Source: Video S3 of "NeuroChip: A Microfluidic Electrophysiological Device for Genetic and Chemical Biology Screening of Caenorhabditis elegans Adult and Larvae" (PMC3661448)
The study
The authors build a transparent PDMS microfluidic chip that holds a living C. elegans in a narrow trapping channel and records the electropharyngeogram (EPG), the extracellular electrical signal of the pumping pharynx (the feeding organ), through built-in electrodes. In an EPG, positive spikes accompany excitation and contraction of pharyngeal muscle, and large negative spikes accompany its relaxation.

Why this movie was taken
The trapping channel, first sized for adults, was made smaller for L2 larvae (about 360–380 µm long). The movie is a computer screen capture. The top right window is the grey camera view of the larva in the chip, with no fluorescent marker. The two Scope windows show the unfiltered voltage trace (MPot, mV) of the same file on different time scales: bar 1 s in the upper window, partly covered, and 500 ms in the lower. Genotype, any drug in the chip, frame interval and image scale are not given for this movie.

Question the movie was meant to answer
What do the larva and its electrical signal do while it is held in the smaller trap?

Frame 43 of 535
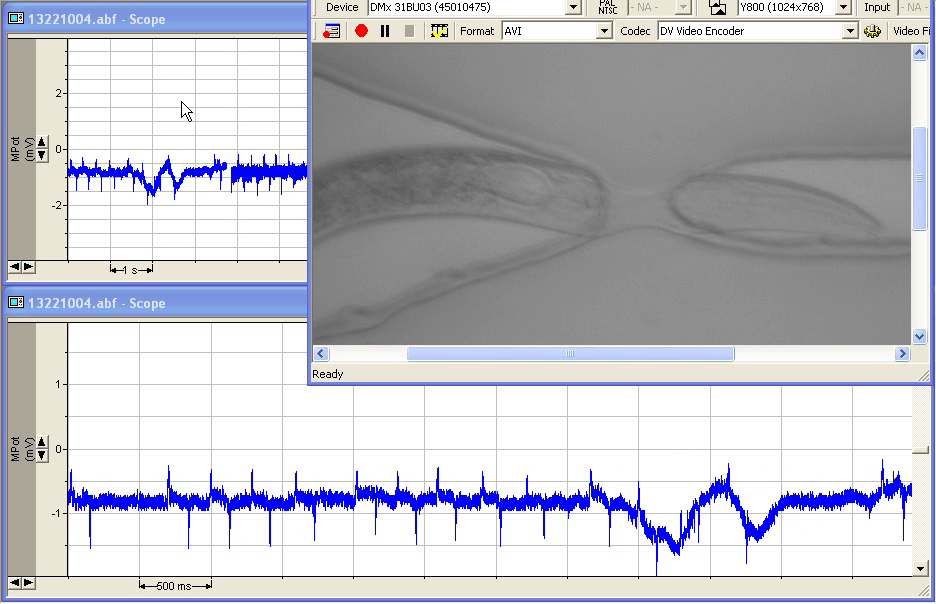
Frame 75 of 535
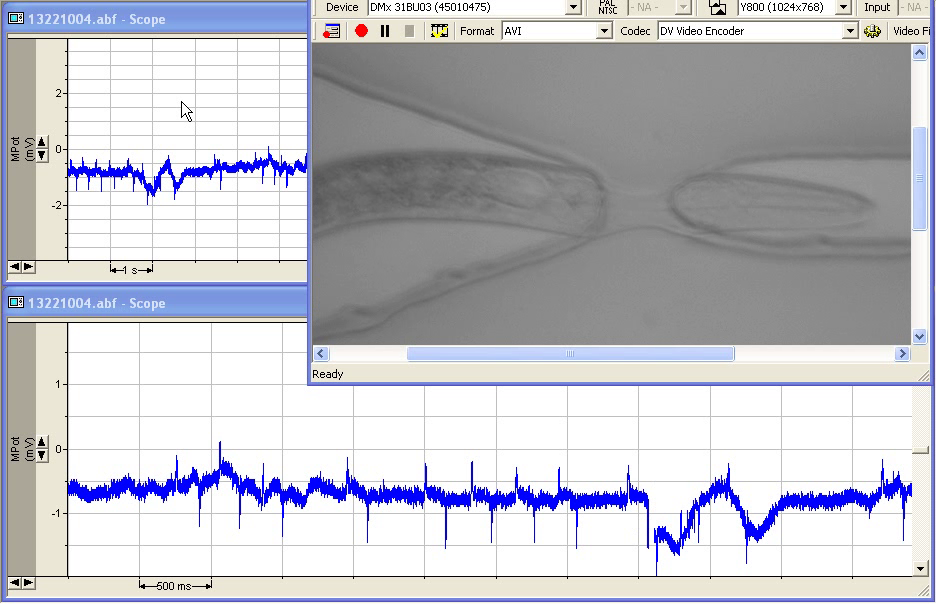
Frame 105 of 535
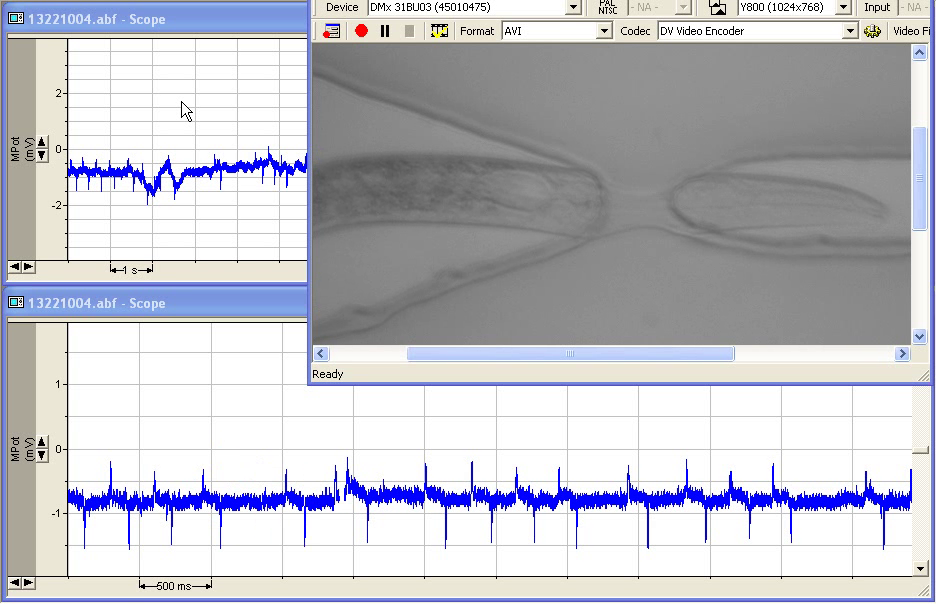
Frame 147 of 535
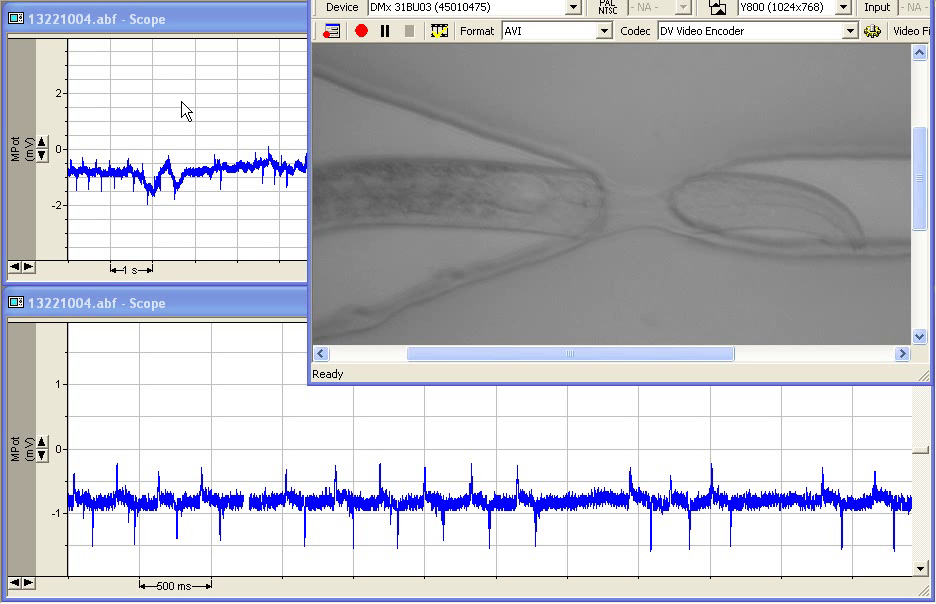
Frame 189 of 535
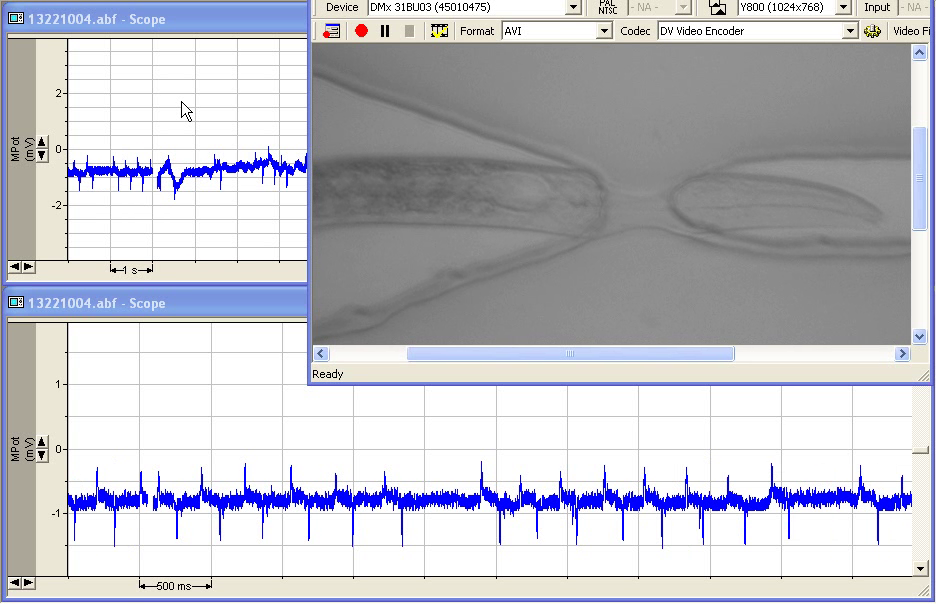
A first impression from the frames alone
Two large baseline swings come about 53 s apart, each followed 2–3 s later by a smaller hump: possible electrical trace of the defecation motor program. Seen: the first large swing falls near frames 27–40. Another of about 1 s falls near frames 459–473, the largest until a drop near frame 515. At roughly 8 frames per second (from the scale bar) they are about 53 s apart. Each is followed about 2–3 s later by a smaller slow hump (sweeps at frames 62–92 and 489–504). The pharynx hardly shifts in the trap, and other head bends leave the baseline flat, so my notes could not explain the swings. Established: well-fed C. elegans run a defecation program roughly every 45–50 s, with a posterior body contraction followed about 3 s later by an anterior one. Inference: body-wall current or strain from these two steps could reach the electrodes. Weaknesses: there are only two events, the tail is not seen, the swings differ in size, smaller sags occur near frames 214–237, and the drop near frame 515 does not fit the cycle.

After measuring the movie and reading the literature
Two voltage swings; defecation link open, not shown
A trapped worm larva's feeding-organ recording shows two brief slow voltage swings 54 seconds apart; this film gives no evidence that they mark the gut-emptying cycle, although one ten-minute adult trace printed in the same paper shows nine swings at a similar, fairly regular spacing that nobody comments on.

A larva is pinched at the neck, head to the right and trunk to the left; the tail is never seen. Image changes in the pharynx lock to the electrical spikes at -0.03 s lag, so camera and trace can be compared.

The observation holds. In 67.5 s of rebuilt voltage the pharynx pumps about 2.8 times per second. On this ride two slow swings: one at 4–5 s, dipping twice by about 0.6 and 0.5 mV, and one at 58.4–59.1 s, dipping about 0.25 mV and then overshooting. The dips are 54.3 s apart; humps follow 2 of 2 swings after 2.8 and 2.2 s. Background scatter is 0.04 mV.

The cause cannot be tested in this movie: there is one interval, no tail, no mutant, and no stated food or drug. Against defecation, three further excursions break the cycle; at 65 s the deviation exceeds that of swing 2. Two random events would fall 45–60 s apart one time in ten, and some pair among five about half the time. Swing and hump together do not repeat. Pharynx retraction at the humps stands out in 0 of 2 events, and pumping slows after 1 of 2 swings. The Methods place worms in saline; the program is not executed without food, and serotonin can inhibit it.

The ordinary reading is not secure either. The authors blame residual movement for baseline drift, but fast body movement accompanies 0 of 2 swings and 2 of 7 excursions, and only 2 of 20 fast body bouts carry an excursion. Head and bulb movement do no better than chance. Spike size and noise stay constant, against a seal change. The source is thus undetermined: muscle current, unseen strain or an electrode transient.

One figure keeps the defecation idea alive. Fig 9B, an adult in 2 mM serotonin, shows nine excursions with eight intervals averaging about 68 s by the scale bar, or 62 s by its printed tags (hand-read). The paper does not comment on them. Only 1 of 6 long NeuroChip traces viewed shows this, and an instrument rhythm is possible. It was found after the fact and says nothing directly about this larva.

The other movies carry no voltage, and my searches found no paper linking the EPG baseline to defecation. I put the link at about one in five. Whole-body filming for ten minutes, fed and unfed, would settle it.

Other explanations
1. Defecation motor program, about 0.22. For: 54.3 s lies in the published 50–60 s period; tail unseen; swing 2 is the best match to swing 1. The strongest support is outside the movie: Fig 9B, an adult NeuroChip trace in 2 mM 5-HT without retinal, shows by eye 9 outward excursions. Their positions read off the enlarged figure give 8 intervals, mean about 68 s by the printed 10-minute bar (range about 59–85 s) or about 62 s by the printed light-on/off tag times, which disagree with the bar; CV about 13%. That is hand-read, found after the fact, one animal, and a periodic instrument source is not excluded. By eye 1 of 6 long NeuroChip traces viewed (4B, 5B, 6A, 7A, 9B, 9C) shows it; 9C has only a few irregular ones. Against: one interval here; two random events fall 45–60 s apart with P 0.10, any pair of five with P 0.53; off-cycle drop and sags; swing-plus-hump does not repeat. Bulb shift at the humps is 1.4 and 0.5 px, neither outside the ordinary range (95th percentile 1.54), so retraction stands out in 0 of 2. Pumping slows after swing 1 but not swing 2 (1 of 2). Saline medium; program not executed without food; serotonin can inhibit it, but drug and food state are not given. 2. Artefact of visible body or head movement, about 0.10: counts above go against it. 3. Screen-capture artefact, under 0.03: pump-locked image change at -0.03 s lag, swings lie in mid-sweep.

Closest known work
Nearest: PMC3661448 (source; opened by keyword and figures): same device, baseline drift ascribed to movement; Fig 9B plots recurring excursions without comment. Left as new: at most a possible, unproven link of EPG baseline swings to the defecation cycle. PMC4657007 (opened, passages): posterior and anterior contractions, period 50–60 s, from body length; no EPG in passages read. PMC9120479 (opened, passages): AVL/DVB action potentials and imaging of the program every ~45 s; patch clamp, not EPG. PMC5736584 (opened, passages): defecation-cycle electrophysiology in Heterorhabditis gut cells; program not executed in C. elegans without food. PMC5500410 (opened, passages): extracellular body-wall muscle recordings in intact C. elegans, not correlated with movement; 1–100 Hz filtered, no defecation link in passages read. PMC5196495 (opened, passages): EPG of parasite larvae; no reliable link of pumps to body movement. PMC2795780 (opened, passages): slow drift treated as noise. PMC7252377 (opened, passages): serotonin signalling can inhibit defecation. PMC5760098 (opened, passages): nothing on EPG baseline. PMC12125632 (search abstract only): body-wall contraction inhibits pumping.

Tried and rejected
My first report leaned on residual movement because the 27.8 s sag and 65 s drop coincide with body movement. The count in a check does not support it (2 of 7, below the chance mean of 3.5) and I withdrew it as the leading cause. Phase-correlation tracking jumped and was replaced by template tracking. Wall control fails at 41–42 s and after about 57 s because the body enters the crop. Periodicity cannot be tested on one interval. Bulb movement occurs near swing 1 and hump 1, but not near swing 2 or hump 2. The absent retraction is a weak negative: a pinched neck may hide it, although pump-locked image change was detected in the same region. Fig 9B spacing was read by hand, not computed.

